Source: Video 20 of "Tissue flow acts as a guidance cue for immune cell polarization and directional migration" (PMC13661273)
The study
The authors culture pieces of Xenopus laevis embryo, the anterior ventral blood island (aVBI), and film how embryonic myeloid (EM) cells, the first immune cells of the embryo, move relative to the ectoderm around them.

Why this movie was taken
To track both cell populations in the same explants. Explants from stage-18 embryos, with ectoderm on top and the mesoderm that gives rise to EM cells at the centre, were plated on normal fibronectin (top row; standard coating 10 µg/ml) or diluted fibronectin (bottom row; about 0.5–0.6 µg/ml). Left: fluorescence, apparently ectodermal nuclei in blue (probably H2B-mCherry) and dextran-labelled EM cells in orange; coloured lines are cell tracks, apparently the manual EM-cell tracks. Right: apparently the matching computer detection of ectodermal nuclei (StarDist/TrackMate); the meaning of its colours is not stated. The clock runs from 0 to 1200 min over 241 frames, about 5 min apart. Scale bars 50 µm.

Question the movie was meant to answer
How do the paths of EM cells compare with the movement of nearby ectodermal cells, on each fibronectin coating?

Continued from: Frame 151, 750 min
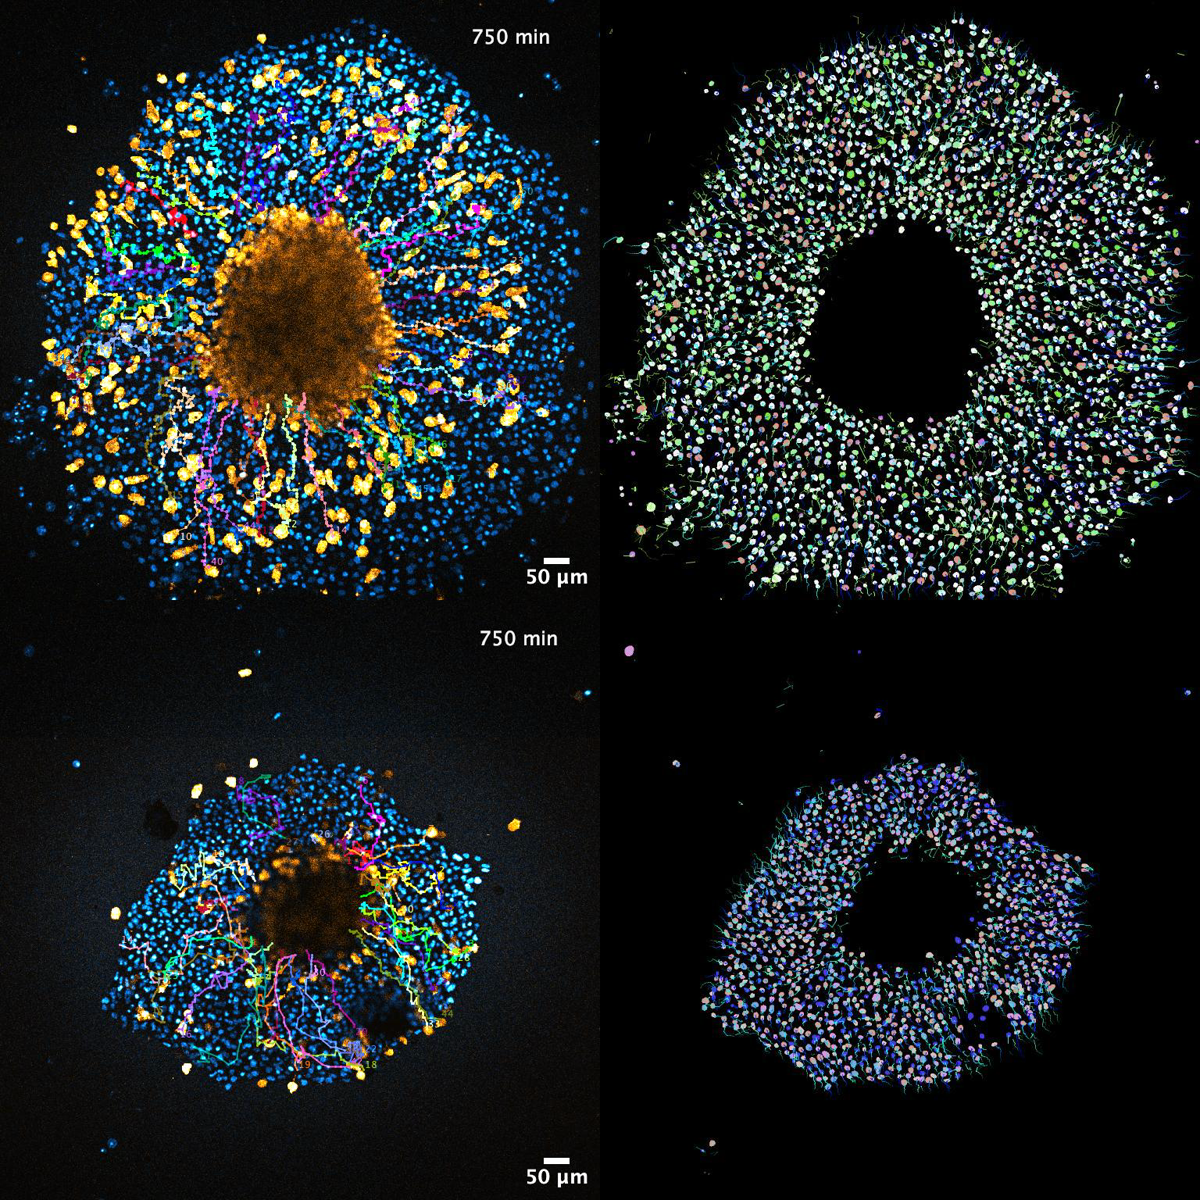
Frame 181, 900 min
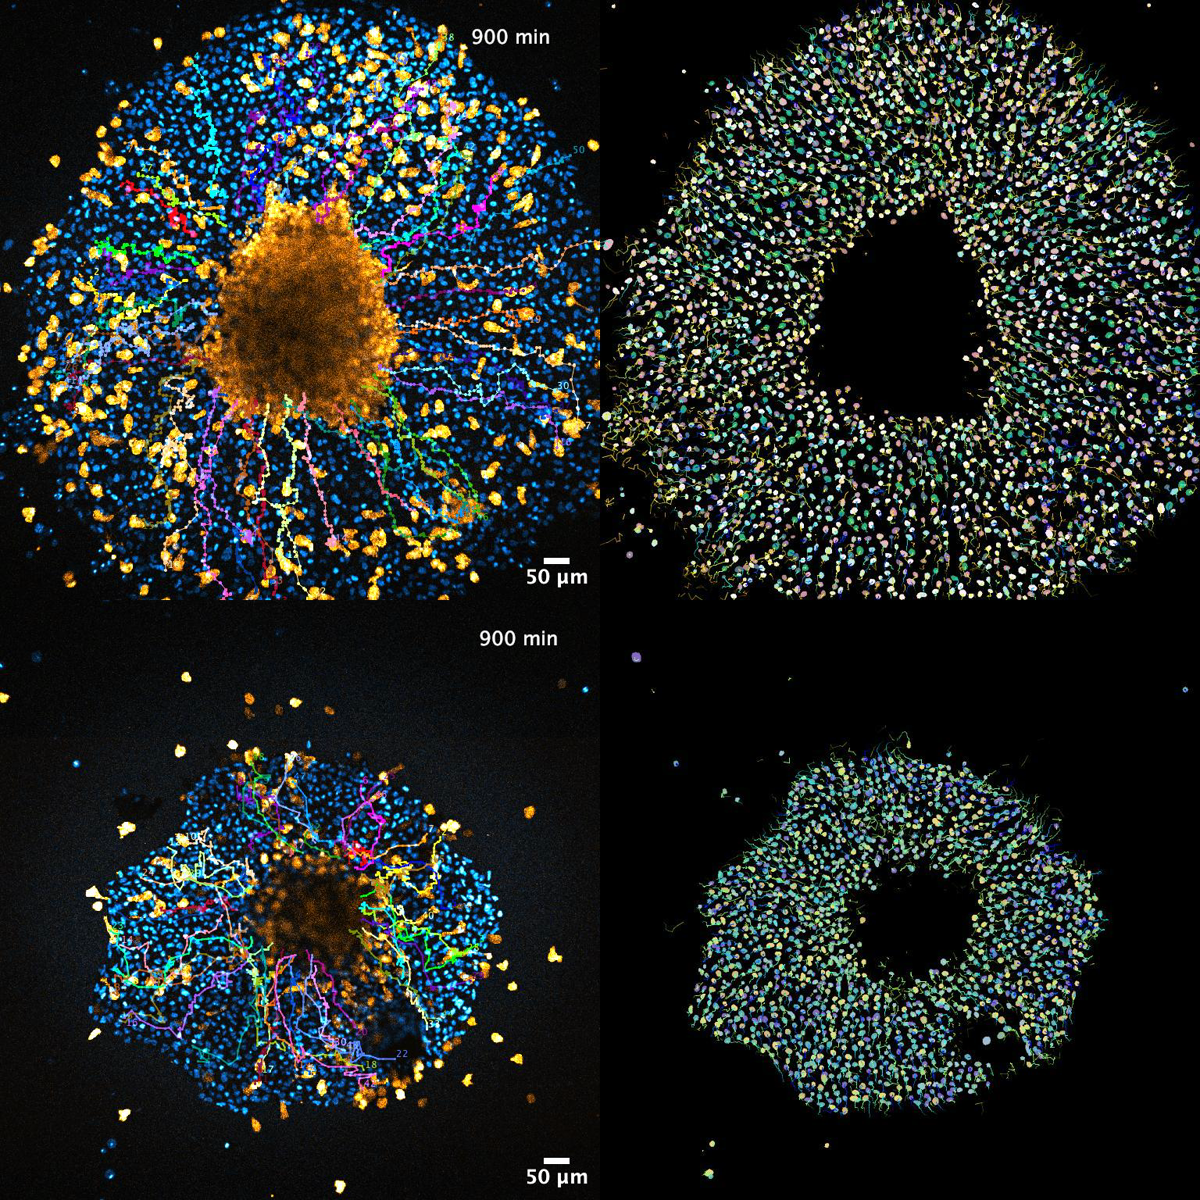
EM cells on diluted fibronectin now leave the ectodermal territory in numbers. Beyond the edge, roughly six to eight bright cells become more than twenty, around most of the perimeter. Many lie 30–100 µm out, whereas the sheet mostly gains about 10–50 µm, and up to 70 µm on one flank. This gradual exit on many sides fits the crawling exits already seen better than drift, though few of these cells carry visible tracks. If so, EM cells need neither ectodermal cover nor a dense coating to move. They may rely little on strong integrin adhesion, or cells may add fibronectin of their own: another movie of this study, stained for Xenopus fibronectin, shows fibrils building up beside the core. Within the collar, one track turns sideways along the margin, across the outward direction.

On normal fibronectin, the sheet advances at least 45 µm on several sides and leaves the field, so its final extent and EM exit there cannot be judged fully. On the late-release flank, EM cells advance about 120 µm, but several tracks below it loop locally, where nuclear path lines run mainly outward. EM cells crowd at one pole of the core, which bulges increasingly from about 825 min, possibly as another batch prepares to leave.

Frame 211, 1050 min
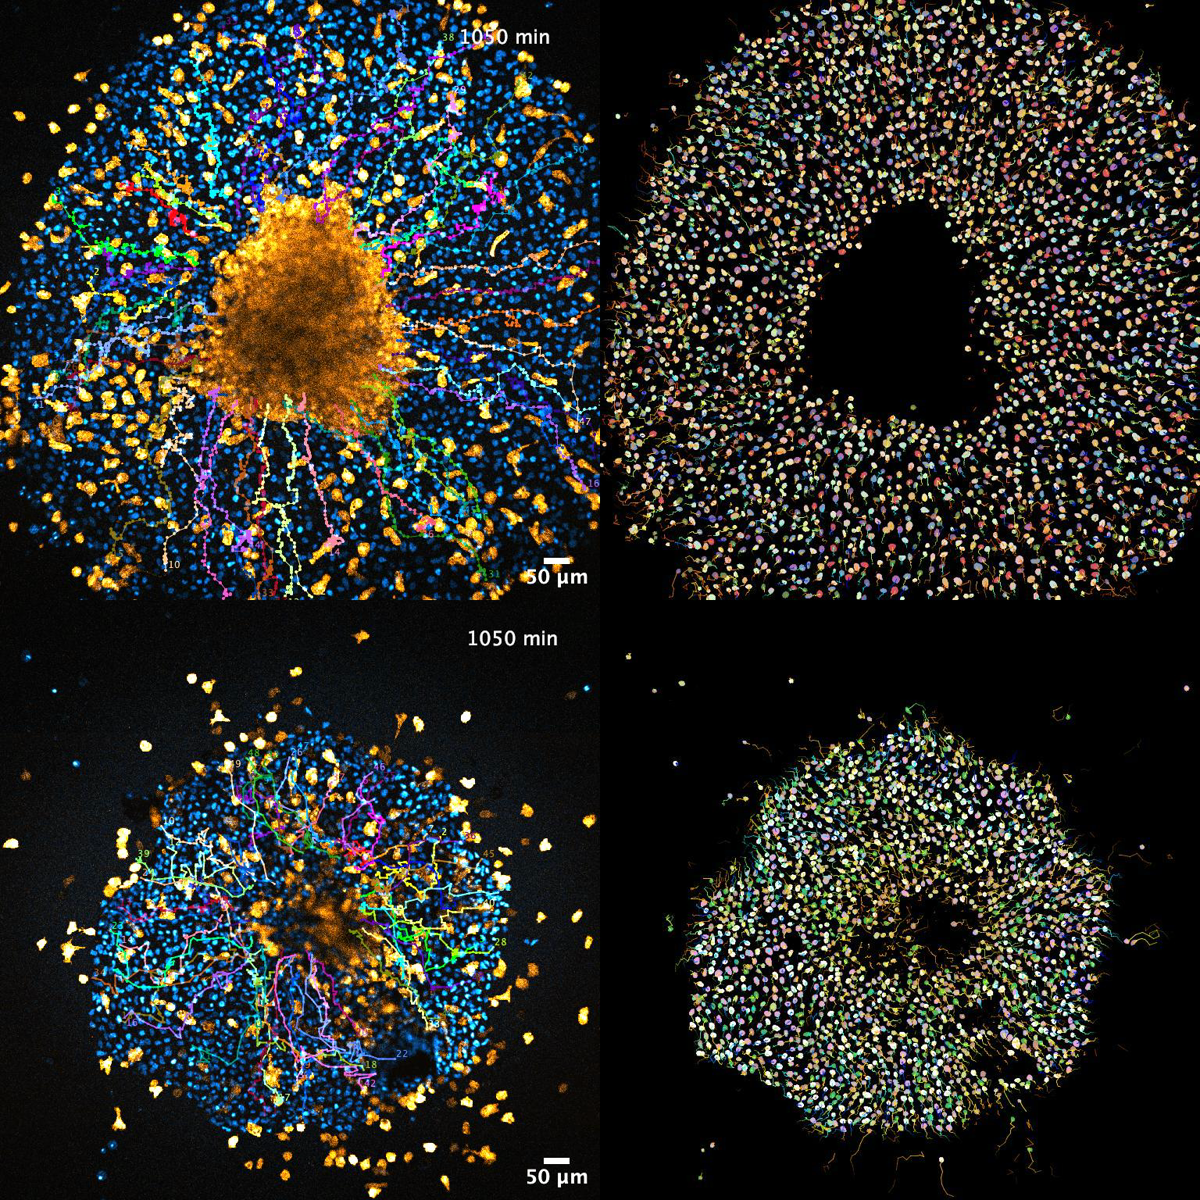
The core on diluted fibronectin is now opening out as its mesoderm empties and flattens. The nucleus-free centre shrinks from about 250 µm to 150 µm across, mostly after 975 min, leaving dispersed EM cells and newly visible nuclei. Continued EM release and thinning probably both contribute; thinning may also bring buried ectodermal nuclei into detection. The sheet gains up to about 60 µm on some sides but almost nothing on others. Beyond it, EM cells more than double, from about 27 to 66, and some are elongated or irregular. Detected objects there will follow long, curved paths, drawn ahead of them, and labelled objects outside step at about 35 µm/h. Curving rather than straight drift strengthens the case for crawling on the sparse coating.

On normal fibronectin the core keeps its size and its bulging pole has not clearly released the batch I suggested, but its EM label brightens from the rim inward. Thick, yolky tissue is probably thinning or clearing, so labelled cells inside become easier to see. The ectoderm still advances roughly 50 µm where its edge is visible, and several EM cells now lie beyond it, so exit is not unique to sparse ligand. Below the late-release flank, one track that had looped locally extends about 100 µm outward, so local wandering can precede dispersal.

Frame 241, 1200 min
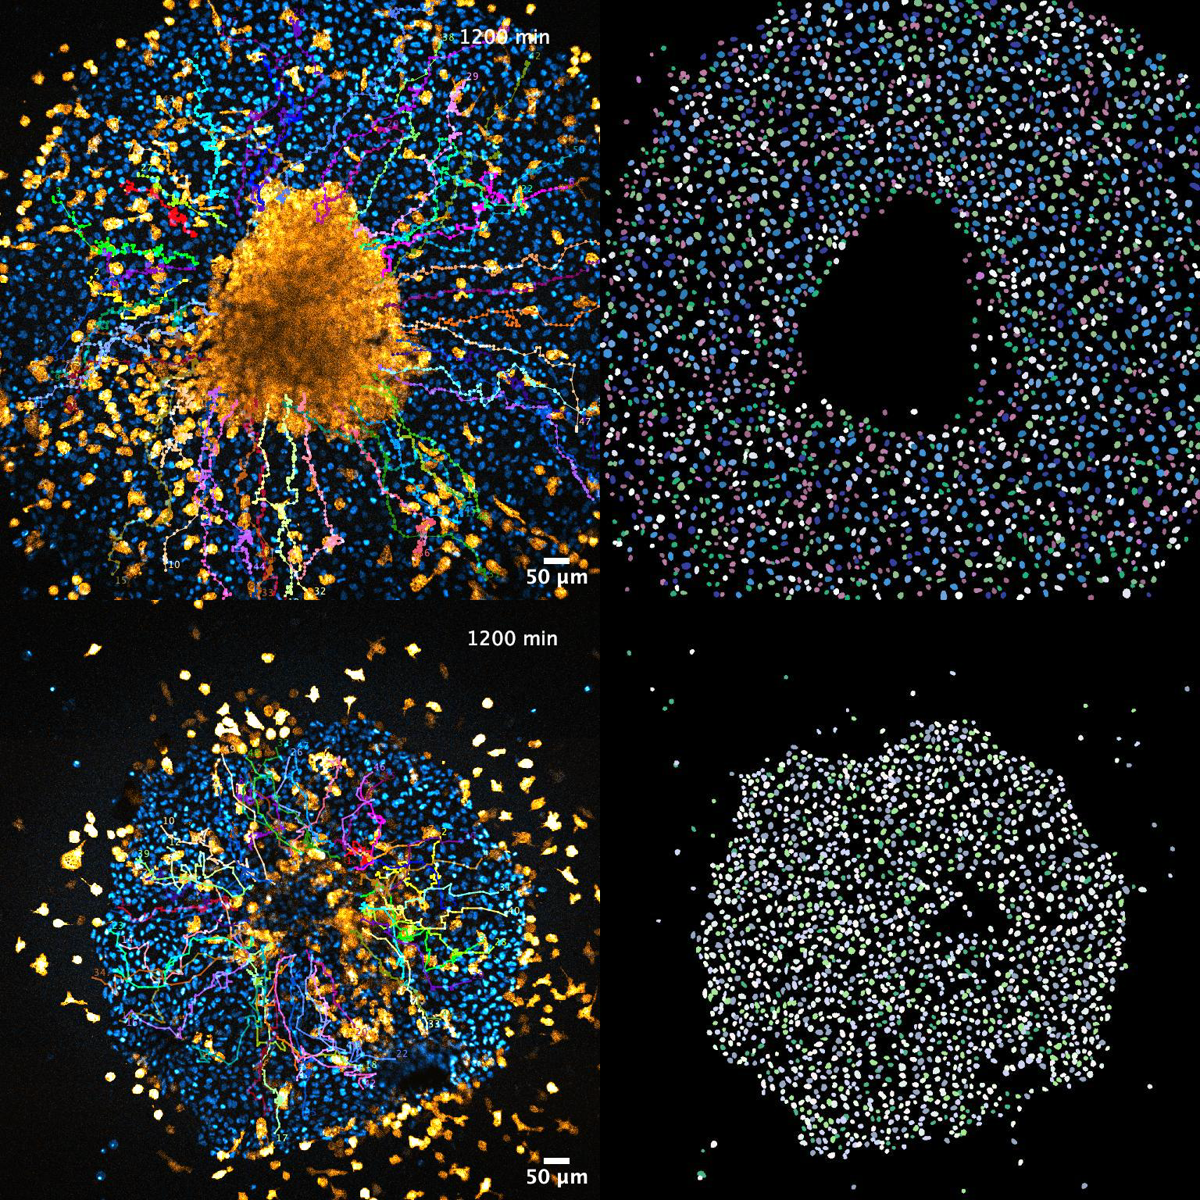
By the end, the ectoderm on diluted fibronectin is still spreading, though more slowly, while EM cells keep dispersing. Most of its margin gains 25–60 µm, less in the second half of the interval, and one lower flank slips inward by up to about 20 µm, so the outline rounds up. Its small nucleus-free centre closes further, exposing closely packed nuclei and scattered EM cells. Beyond the edge, labelled EM cells roughly double again, to well over a hundred, and many now carry pointed protrusions, which makes passive floating less likely than crawling. Others gather at a notch in the margin, perhaps arriving faster than they leave.

On normal fibronectin the sheet still advances roughly 50 µm where its edge remains in view. Its nuclei lie slightly farther apart than on diluted coating, about 14.5 against 13.4 µm, which fits stronger adhesion stretching it thin. The core stays intact and its label brightens further, though EM cells now crowd its lower flank, probably from continued release.

Long EM paths on normal coating look more radial, while several on diluted coating wind and turn sideways. Step by step, however, the two are alike: between 900 and 1140 min about 63% of half-hour EM steps on each lie within 60° of the ectodermal flow beside them, about a fifth run backward, and EM cells move at nearly twice the sheet's speed. Sheet drift, or a shared outward bias, probably helps orient EM paths, while their own motility supplies movement on both coatings. One explant per coating cannot settle this.

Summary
EM cells leave a mesodermal core and disperse within an ectodermal sheet that spreads on fibronectin. On normal coating, the sheet grows from about 600 to 1030 µm across by 600 min and passes the field edge by 900 min. EM cells emerge on one flank by 150 min and around most of the core by 600 min, and the core persists. On diluted coating, the smaller ectoderm spreads less, from about 400 to 850 µm over 1200 min. Most of that gap opens in the first 300 min; from about 450 min the two ectoderms flow outward at similar rates, about 12–16 and 9–14 µm/h, the diluted one slowing near the end. EM cells emerge later on diluted coating, cross the sheet's edge from about 640 min and in numbers by 900 min; by 1200 min many outside carry protrusions and the core has opened. EM cells therefore probably crawl actively on both coatings. However, the explants began at different sizes and their relative expansion by 600 min was not far apart, roughly 1.7-fold and 1.5-fold, so coating may not explain every difference.

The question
Partly. EM paths share the ectoderm's outward direction only loosely. On normal fibronectin, about two-thirds of half-hour EM steps lie within 60° of the motion of ectodermal nuclei beside them, twice the chance share, yet about a fifth run backward. EM cells also move faster, at about 20–30 µm/h against 12–16 µm/h, and the late-release front outpaces the sheet edge by 750 min. On diluted fibronectin, individual tracks look more winding and some run along the margin, but steps measured after 600 min show the same alignment and similar speeds, so a weaker match is not established. This fits sheet motion, or a shared outward bias from the core, helping to orient EM cells that supply most of their own movement. The step comparison links cells automatically and favours slow, easily followed ones; few diluted cells were available before 600 min, detection may include some EM cells, and there is one explant per coating.

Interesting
EM cells on normal fibronectin leave the core sector by sector, with the opposite flank releasing several hours after the first. Local maturation or mesoderm position could set this timing. The sequence is clear; the cause is a guess. Marking mesoderm sectors and rotating or swapping them before plating would test it.

The core opens on diluted fibronectin after about 975 min but persists on normal coating, where its EM label only brightens. Its smaller starting size may let EM release empty it sooner, or tissue tension may differ. The opening is clear, but linking it to coating is weak. Size-matched replicates with side-view imaging and volume measurement would separate these.

EM cells on diluted fibronectin leave the ectoderm in numbers, from about 6 outside at 750 min to about 125 at 1200 min, many with pointed protrusions. A few probably floated, but at least one can be followed across the edge. They may need little integrin adhesion, or the tissue may supply its own ligand: another movie of this study shows Xenopus fibronectin fibrils building up beside the core. I am fairly confident most crawl, less so about the mechanism. Isolated EM cells could be filmed across fibronectin doses, with α5β1 blocking and with their own fibronectin depleted.

